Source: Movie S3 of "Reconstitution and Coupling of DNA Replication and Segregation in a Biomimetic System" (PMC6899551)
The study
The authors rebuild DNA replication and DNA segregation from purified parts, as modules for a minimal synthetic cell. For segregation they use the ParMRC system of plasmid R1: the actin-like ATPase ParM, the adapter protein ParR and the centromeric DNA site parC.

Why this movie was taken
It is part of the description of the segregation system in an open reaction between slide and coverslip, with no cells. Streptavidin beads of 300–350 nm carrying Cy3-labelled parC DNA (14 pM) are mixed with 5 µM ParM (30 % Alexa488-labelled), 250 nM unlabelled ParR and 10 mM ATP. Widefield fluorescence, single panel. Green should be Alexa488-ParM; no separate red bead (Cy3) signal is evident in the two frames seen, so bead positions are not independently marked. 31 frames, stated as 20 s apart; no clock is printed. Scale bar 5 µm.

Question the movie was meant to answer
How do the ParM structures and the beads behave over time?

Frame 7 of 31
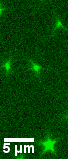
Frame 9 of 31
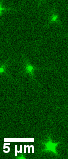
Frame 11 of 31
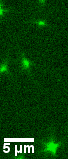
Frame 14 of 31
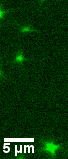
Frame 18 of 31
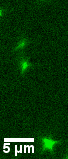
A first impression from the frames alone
Wandering and pushing speeds together imply a load that one long ParM filament probably could not bear. Frames show: while unlinked the partner moves roughly 0.4 µm per 20 s; while linked it is driven at about 80 nm/s. If the wandering is thermal, its diffusion coefficient is only about 0.002 µm²/s. The Einstein relation (force = kT × speed / D) then gives roughly 0.15 pN whatever the viscosity; extra drift in the wandering would make this an underestimate. If a ParM filament's persistence length is taken as about 10 µm (an assumption), its buckling force at 10 µm length would be only about 0.004 pN. Inference: long pushing needs a cross-linked bundle, or the drag changes during pushing. This connects strand thinning to bowing: losing filaments could turn a strut into a slack thread. The low mobility is itself unexplained, since filament size alone would not slow a bead several hundredfold in water.

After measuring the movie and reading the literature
ParM struts are probably bundles, as already reported
Comparing how fast one bead is pushed with how little it wanders suggests a push of roughly 0.1 piconewton (0.03 to 0.25 depending on the analysis), but no force, viscosity or filament number was measured, the liquid was deliberately thickened, and the paper already reports that these ParM strands are many-filament bundles.

How hard does a growing ParM strand push a DNA-coated bead? The first reader compared one bead's driven speed with its unlinked jiggling and argued that a single long filament would collapse. The decisive tests, a force measurement, a tracer for viscosity and a filament count in a long strand, cannot be run on these movies. The comparison rests on one bead in one movie.

The raw numbers mostly hold. In frames 19-25 all 6 of 6 steps are 1.3-1.85 µm, about 72 nm/s at the stated interval. In the second bout only the middle two of four steps are that fast. Otherwise the bead moves about 0.5 µm per frame. The load is 0.07-0.17 pN for most choices but 0.03-0.25 pN over all estimators. It does not depend on the frame interval, which matters because the supplement says 20 s per frame while Figure 3 shows the recording as 210 s, with irregular panels.

The thermal premise is weak. Over frames 5-17 the motion is more persistent than diffusion (p = 0.006), and in frames 5-12, 6 of 7 steps lead away from the large aster. Whether the bead was truly unlinked cannot be told: my scan also misses strands visible in frames 2-4. Three of three asters in movie S4 do wander nearly diffusively at similar D, which rescues the order of magnitude only.

Two claimed puzzles have ordinary answers. Low mobility is expected: the reaction contains 0.4 % methylcellulose and BSA, and beads carry filament brushes. The observed D would need roughly 20-130 mPa·s for a 1 µm radius, plausible but unmeasured. Bundling is in the source paper: microscopy shows more than 20 filaments per bundle, and the discussion extends this to spindles. Methylcellulose thickens ParM filaments and bundles actin.

The mechanical step is inference. With an assumed 10 µm persistence length, one unsupported filament buckles below even the lowest load estimate. Twenty uncoupled filaments would bear about 0.11 pN at 8.5 µm, so cross-linking is not required. Slight elasticity of the medium, which methylcellulose has, could brace a single filament. The electron micrographs show bundles near beads, not long strands. The link from thinning to bowing is untested.

Verdict: measurements roughly right, bundle conclusion probably right but already in the source paper. The nearest paper is the source itself. What is left is an order-of-magnitude load for one bead. Low interest.

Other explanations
1) Glass adhesion limits wandering (stated refuter). For: the large aster is least mobile (D 0.0012), and contact cannot be seen. Against: silanised glass and BSA; 3 of 3 S4 asters move with exponent 1.02-1.18. Not excluded; about 0.15.

2) 'Wandering' is residual pushing or pulling by faint strands. For: 6 of 7 steps away from the large aster in frames 5-12, and non-thermal statistics; visible faint strands escape my scan. Against: no strand clearly detected, weak evidence. About 0.5 for frames 5-12, 0.2 for 12-17.

3) A single filament pair braced by an elastic medium. For: methylcellulose solutions are elastic (PMC2443286, another grade); about 0.09 Pa of foundation stiffness would hold one filament at 0.12 pN (inference). Against: TEM bundles. About 0.07. Viscous delay alone fails (0.4-1.3 s to buckle).

4) Drag differs during pushing (shear-thinning, brush size). Untestable; changes the load by an unknown factor.

5) Common drift or flow: neighbours uncorrelated; below 0.05.

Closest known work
Nearest: PMC6899551, the source (opened): same recording, bundles by TEM; no load estimate.
PMC11164925 (opened, passages): ParM filaments thicker in 0.4 % methylcellulose at 1 mM ATP; no mechanics found in the passages.
PMC2443286 (opened): methylcellulose is viscoelastic and bundles actin above 0.2 %; actin rather than ParM, 4000 cP grade rather than 400 cP.
PMC3794156 (opened, passages): antiparallel ParM pairing in the bipolar spindle; no stiffness found in the passages.
Garner 2007 and Salje 2009 (bundles in E. coli) seen only as references; a published ParM force or stiffness cannot be excluded.
Left as new: only an order-of-magnitude, clock-independent load estimate from one bead.

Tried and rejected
Stage drift. Treating frames 5-17 as thermal (p = 0.006). Calling frames 5-17 strand-free: withdrawn, because the scan also fails on visible strands in frames 2-4, and the first scan gave a contrast of 9.2 (z 5.5) towards the top aster in frame 8, p = 0.075 on retest. A narrow force range of 0.07-0.17 pN: widened after including all estimators. One constant interval from Fig. 3 (impossible). Viscous delay saving a single filament. A unit slip gave zeros in one printout of; only its later table is used. Garner 2007 is not in the open collection (searched; the id tried in a check was a guess).

